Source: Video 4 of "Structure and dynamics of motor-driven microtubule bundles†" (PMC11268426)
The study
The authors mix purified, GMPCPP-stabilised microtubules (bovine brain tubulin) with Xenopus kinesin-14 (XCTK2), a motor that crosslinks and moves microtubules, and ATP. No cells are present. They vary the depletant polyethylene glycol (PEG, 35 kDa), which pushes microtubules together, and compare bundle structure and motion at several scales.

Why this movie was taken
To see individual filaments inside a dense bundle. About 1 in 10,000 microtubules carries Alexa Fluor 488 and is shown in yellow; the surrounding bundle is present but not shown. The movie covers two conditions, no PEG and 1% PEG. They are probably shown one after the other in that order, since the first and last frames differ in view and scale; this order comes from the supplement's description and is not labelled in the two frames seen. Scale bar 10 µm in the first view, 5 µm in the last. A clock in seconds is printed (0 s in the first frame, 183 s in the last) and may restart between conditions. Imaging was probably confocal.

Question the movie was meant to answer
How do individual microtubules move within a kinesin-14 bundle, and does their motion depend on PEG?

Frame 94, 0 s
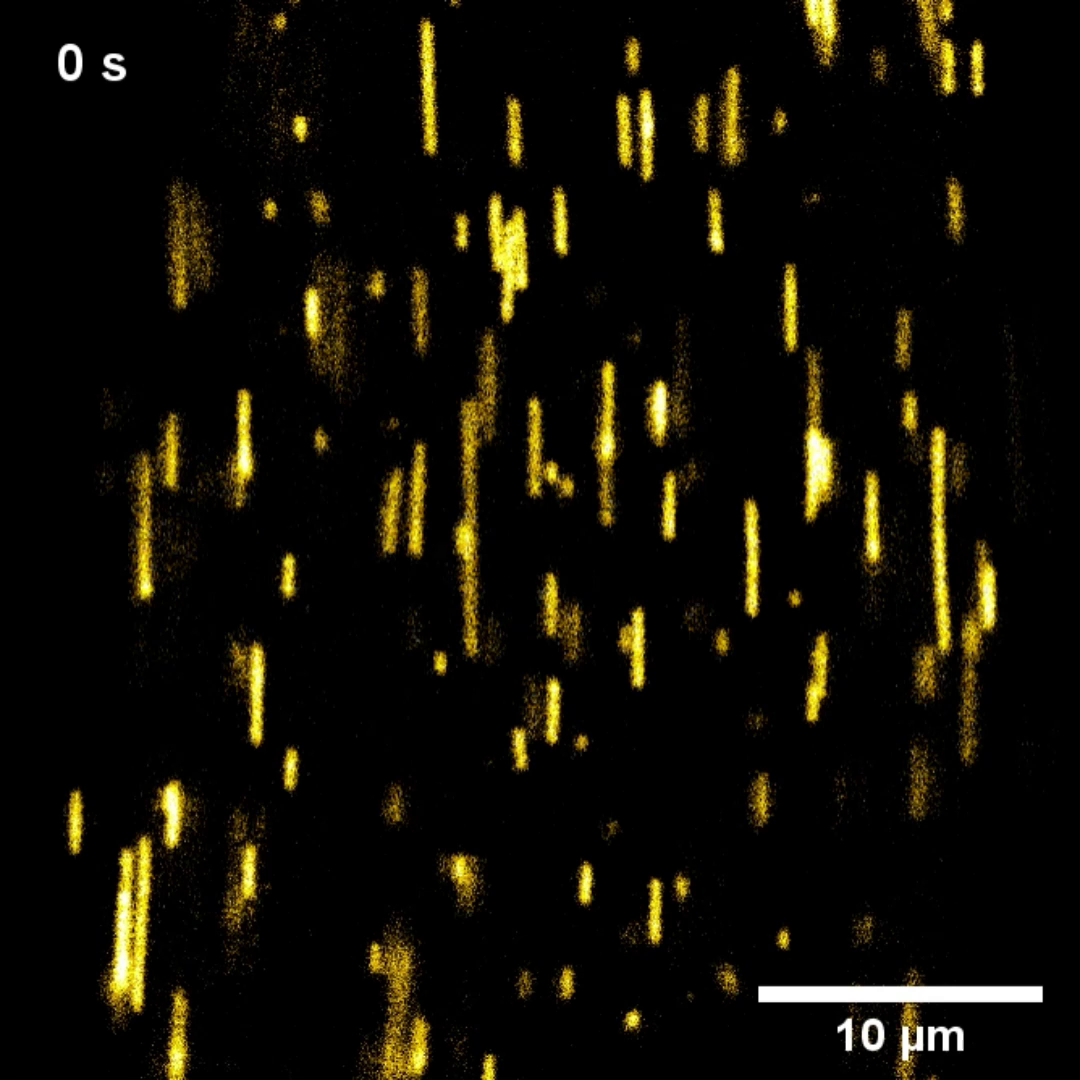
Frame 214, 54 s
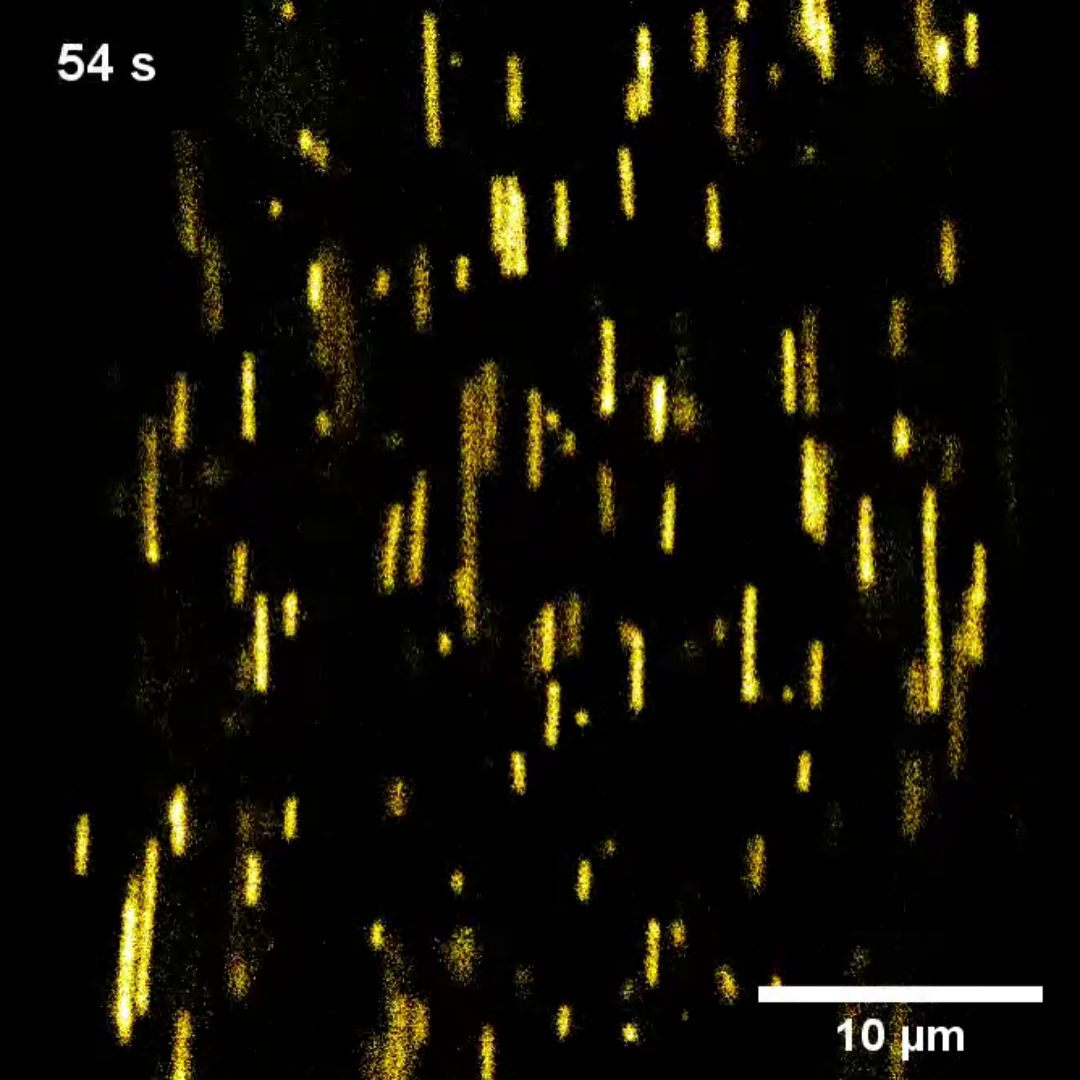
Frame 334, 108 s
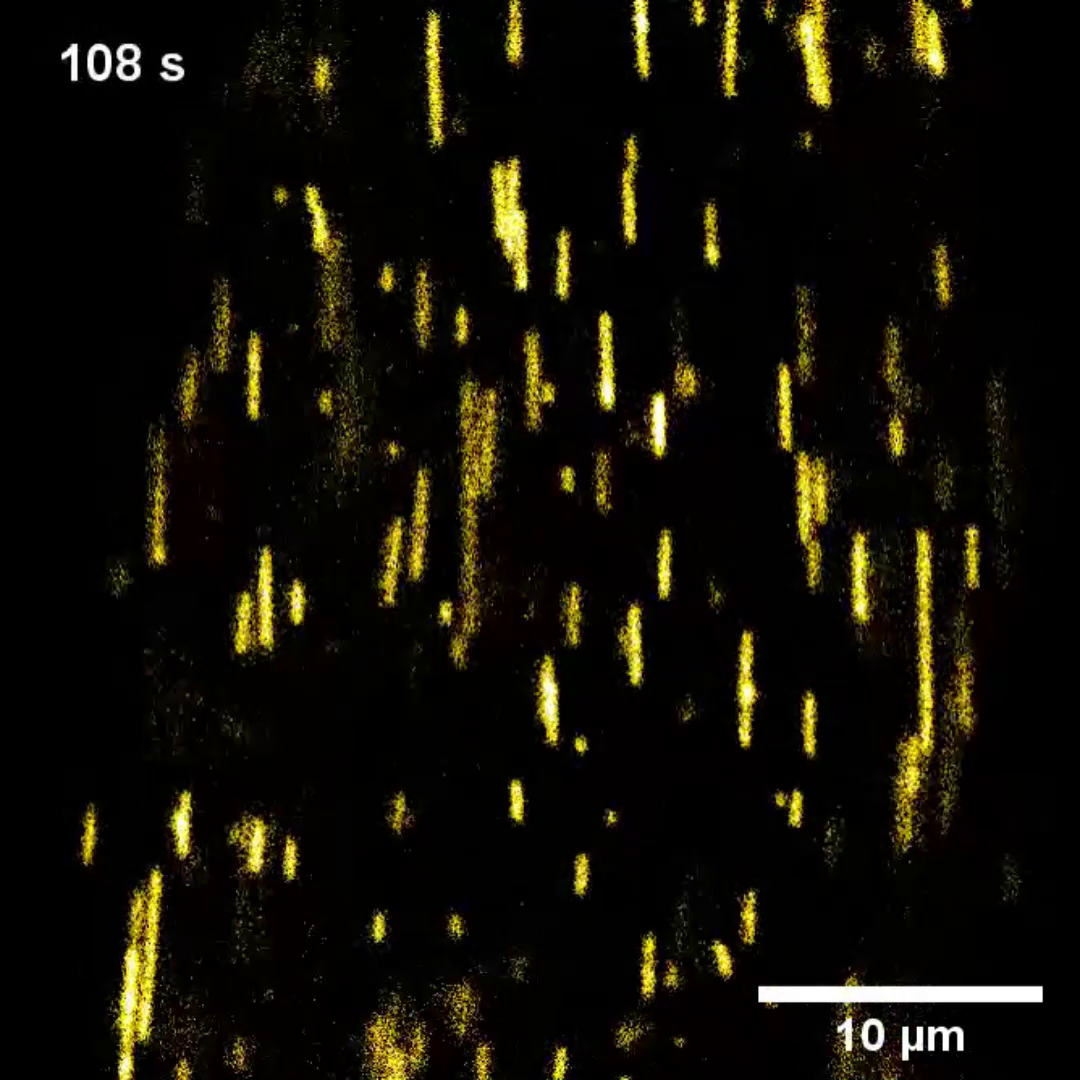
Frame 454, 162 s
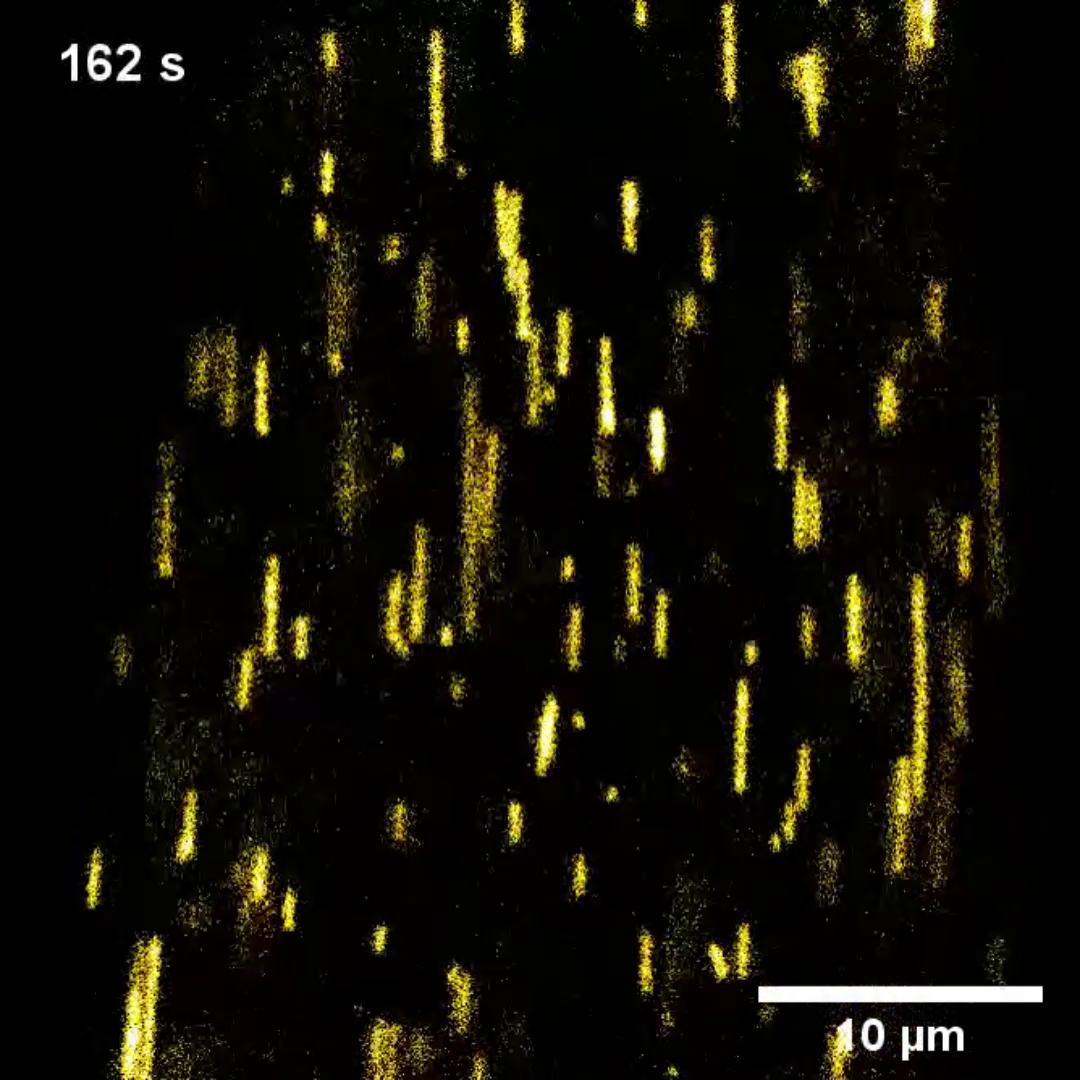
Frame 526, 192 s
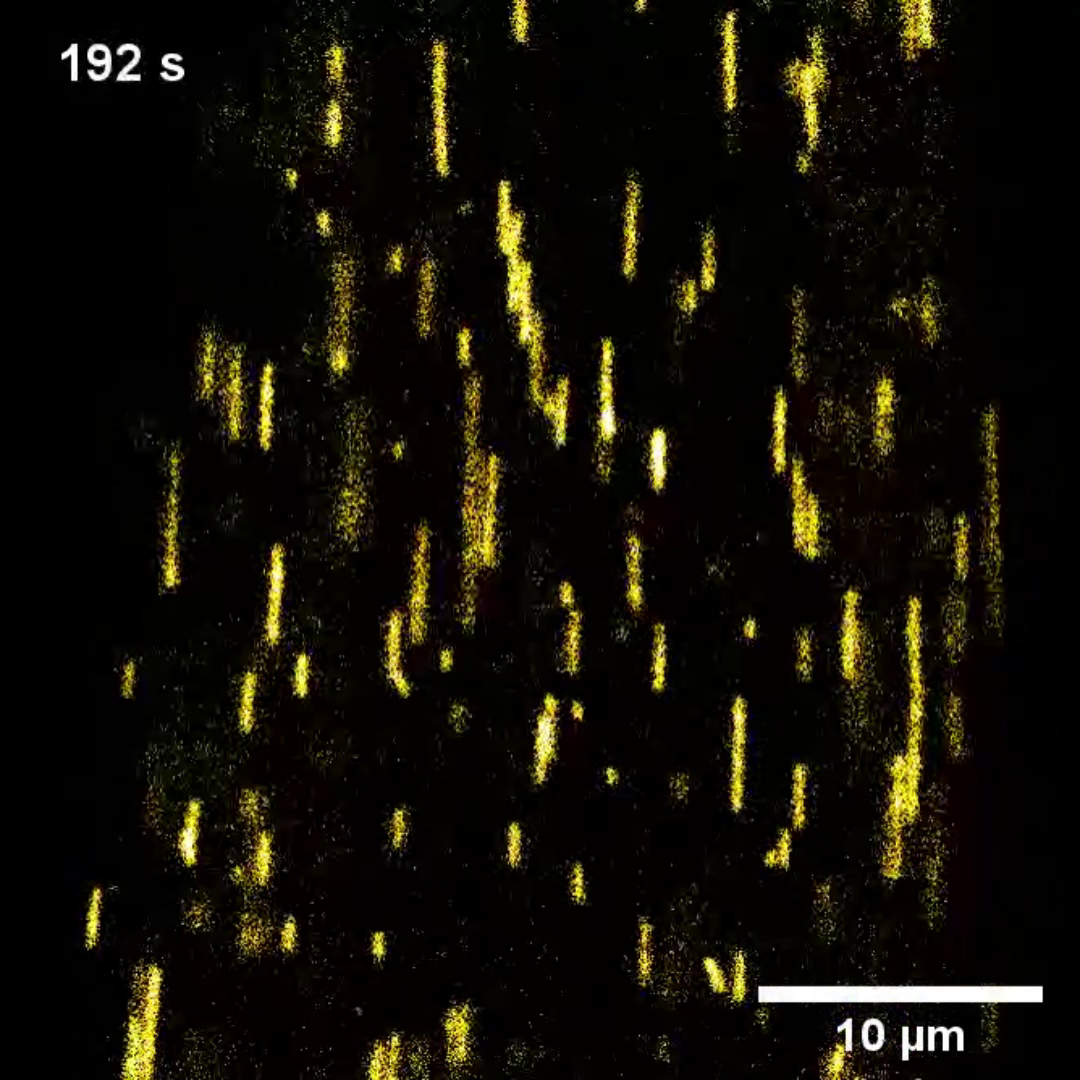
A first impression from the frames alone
The bundle narrows sideways while it lengthens, in both conditions. Seen, by eye on the contact sheets: without PEG, tracers on both flanks creep toward the midline. The long filament on one flank moves inward about 1 µm in 192 s, a filament on the opposite flank also about 1 µm, filaments nearer the centre less, and mid-bundle ones hardly at all. The shift grades across the width, giving roughly 7% narrowing over about 28 µm (about 4 x 10^-4 per s). With PEG both flanks also converge, by roughly 4% in 183 s (about 2-3 x 10^-4 per s). The notes measured only axial motion and estimated extension at 5 and 4 x 10^-4 per s. Established: material that conserves volume must thin as it extends, each transverse axis contracting at about half the extension rate if symmetric, or at the full rate if flattened. Inference: the measured narrowing lies between these, so extension is probably a real deformation rather than a tracer-sampling artefact, and the dense bundle behaves as nearly volume-conserving with and without PEG. Active lateral zipping by XCTK2 is an alternative. Anisotropic change (narrower but longer) argues against a change of magnification.

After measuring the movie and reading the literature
Motor-driven microtubule bundles narrow as they lengthen
Two bundles of microtubules driven by a crosslinking motor, one without and one with a crowding agent, slowly get thinner while they lengthen, as the source paper already plots for other bundles.

Kinesin-14 crosslinks microtubules and slides antiparallel ones apart, so bundles lengthen. The first reader saw by eye that tracers on both flanks also creep inward. That is right, in 2 of 2 bundles of this movie, one per condition.

Some tests cannot be run: depth was not imaged, there is no motor-free control, and each condition is a single bundle. Volume conservation and cause are therefore untested.

Without PEG, 63 of 66 tracers in the outer thirds move inward; with 1% PEG, 33 of 34. Fits to 100 and 50 tracks give lateral strain rates of -3.2e-4 and -2.7e-4 per s, with narrow intervals that do not change with track length. Shuffling positions destroys the trend, and synthetic movies with known or zero strain are recovered.

A tapered bundle drifting lengthwise would make oppositely moving tracers disagree; they agree. Zoom would change both axes alike and alter filament length; neither happens.

Lengthening is less even. With PEG it is +6.4e-4 per s and stable. Without PEG it is +7.6e-4 from all tracks but only +1.6e-4, interval including zero, from the 38 longest, and it falls through the clip. So the lateral/axial ratio of about 0.4 is firm with PEG and not without. It allows constant volume. Against that, the paper's own linear rates extended to 1000 s give a volume of 1.04 without PEG but 0.53 with it, if the rod is round. With PEG a small extra step near the middle improves the fit, so closing sub-bundles may contribute. Intensity-profile widths were mixed: the outer width fell 5.6% without PEG, the interquartile width did not change, and with PEG there was almost no change.

In Video 3, narrowing above 1% appears in 14 of 16 usable clips after tilt correction; 2 are flat and 11 of 27 segments could not be registered, including all the last, highest-PEG ones. I did not measure lengthening there.

The result is not new. The source paper says bundles extend along their length and contract along their width, largely independently of PEG, and plots it with N = 7. Its model figure draws thinning with extension. Fig. 2, Fig. 3 and Fig. S3 do not plot width. What remains is a tracer-level detail: oppositely sliding filaments share one thinning field, in two bundles. Interest is low.

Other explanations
1. Tapered bundle drifting along its axis. Against: opposite movers should show opposite gradients; they agree. For, slightly: lateral velocity has a small dependence on axial velocity (-0.022 and -0.045, CIs exclude 0), i.e. a small mean tilt, but adding it leaves the gradient at -0.30 and -0.28e-3. About 3%.
2. Zoom, focus, tracker or codec artefact. Against: lateral and axial signs are opposite, tracked segment length is nearly constant, synthetic zero gives zero. About 2%.
3. Lateral zipping or closing of sub-bundles. Without PEG no step is favoured, about 10%. With PEG linear plus a step of -2 nm/s at x = 17.7 um is preferred (BIC 186 against 193), the inner half has -0.40e-3 and the left half only -0.14e-3: about 35% as a large contributor there.
4. Compaction with net volume loss. Not excluded; the paper's long-time 1% PEG rates would fit it. About 15% without PEG, 25% with. These overlap with 3 and with the main reading.

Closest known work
Nearest: PMC11268426 (source, opened). Same system, same lengthening and narrowing at 0% and 1% PEG. Differs: bundle outlines and fiducials over 1000 s, not tracer by tracer; no comment on volume. What is left as new is only the tracer-resolved lateral profile. PMC9835929 (opened by keyword search only): kinesin-4 extensile bundles with PEG; no thinning passage returned. PMC9388136 (opened by keyword search only): kinesin-14 HSET and KIF11 networks; no bundle-width strain in the returned passages. PMC10165807 (title and abstract opening only): extensile stress patterning, not tested further. Searches: checks.

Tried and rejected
Rejected: taper/advection, zoom, tracker bias. My first Video 3 count (8 of 8) used 10 hand-picked clips; I replaced it with all 27 segments under one rule (at least 11 of 17 row bands with correlation above 0.93): 16 usable, 14 narrow by more than 1%, 2 flat (frames 201-251 scale 1.007; 3091-3141 scale 0.995). One counted clip (4441-4501) widens, 1.076, before tilt correction and narrows, 0.986, only after it. Of 11 unusable segments 3 had no matching band; one of the rest, 521-651, drifting out of view, reads 1.03 from 3 bands. The highest-PEG clips (last five segments) are all unusable, so narrowing with 1% PEG is not repeated by this measure. Interquartile and PEG profile widths did not show narrowing.

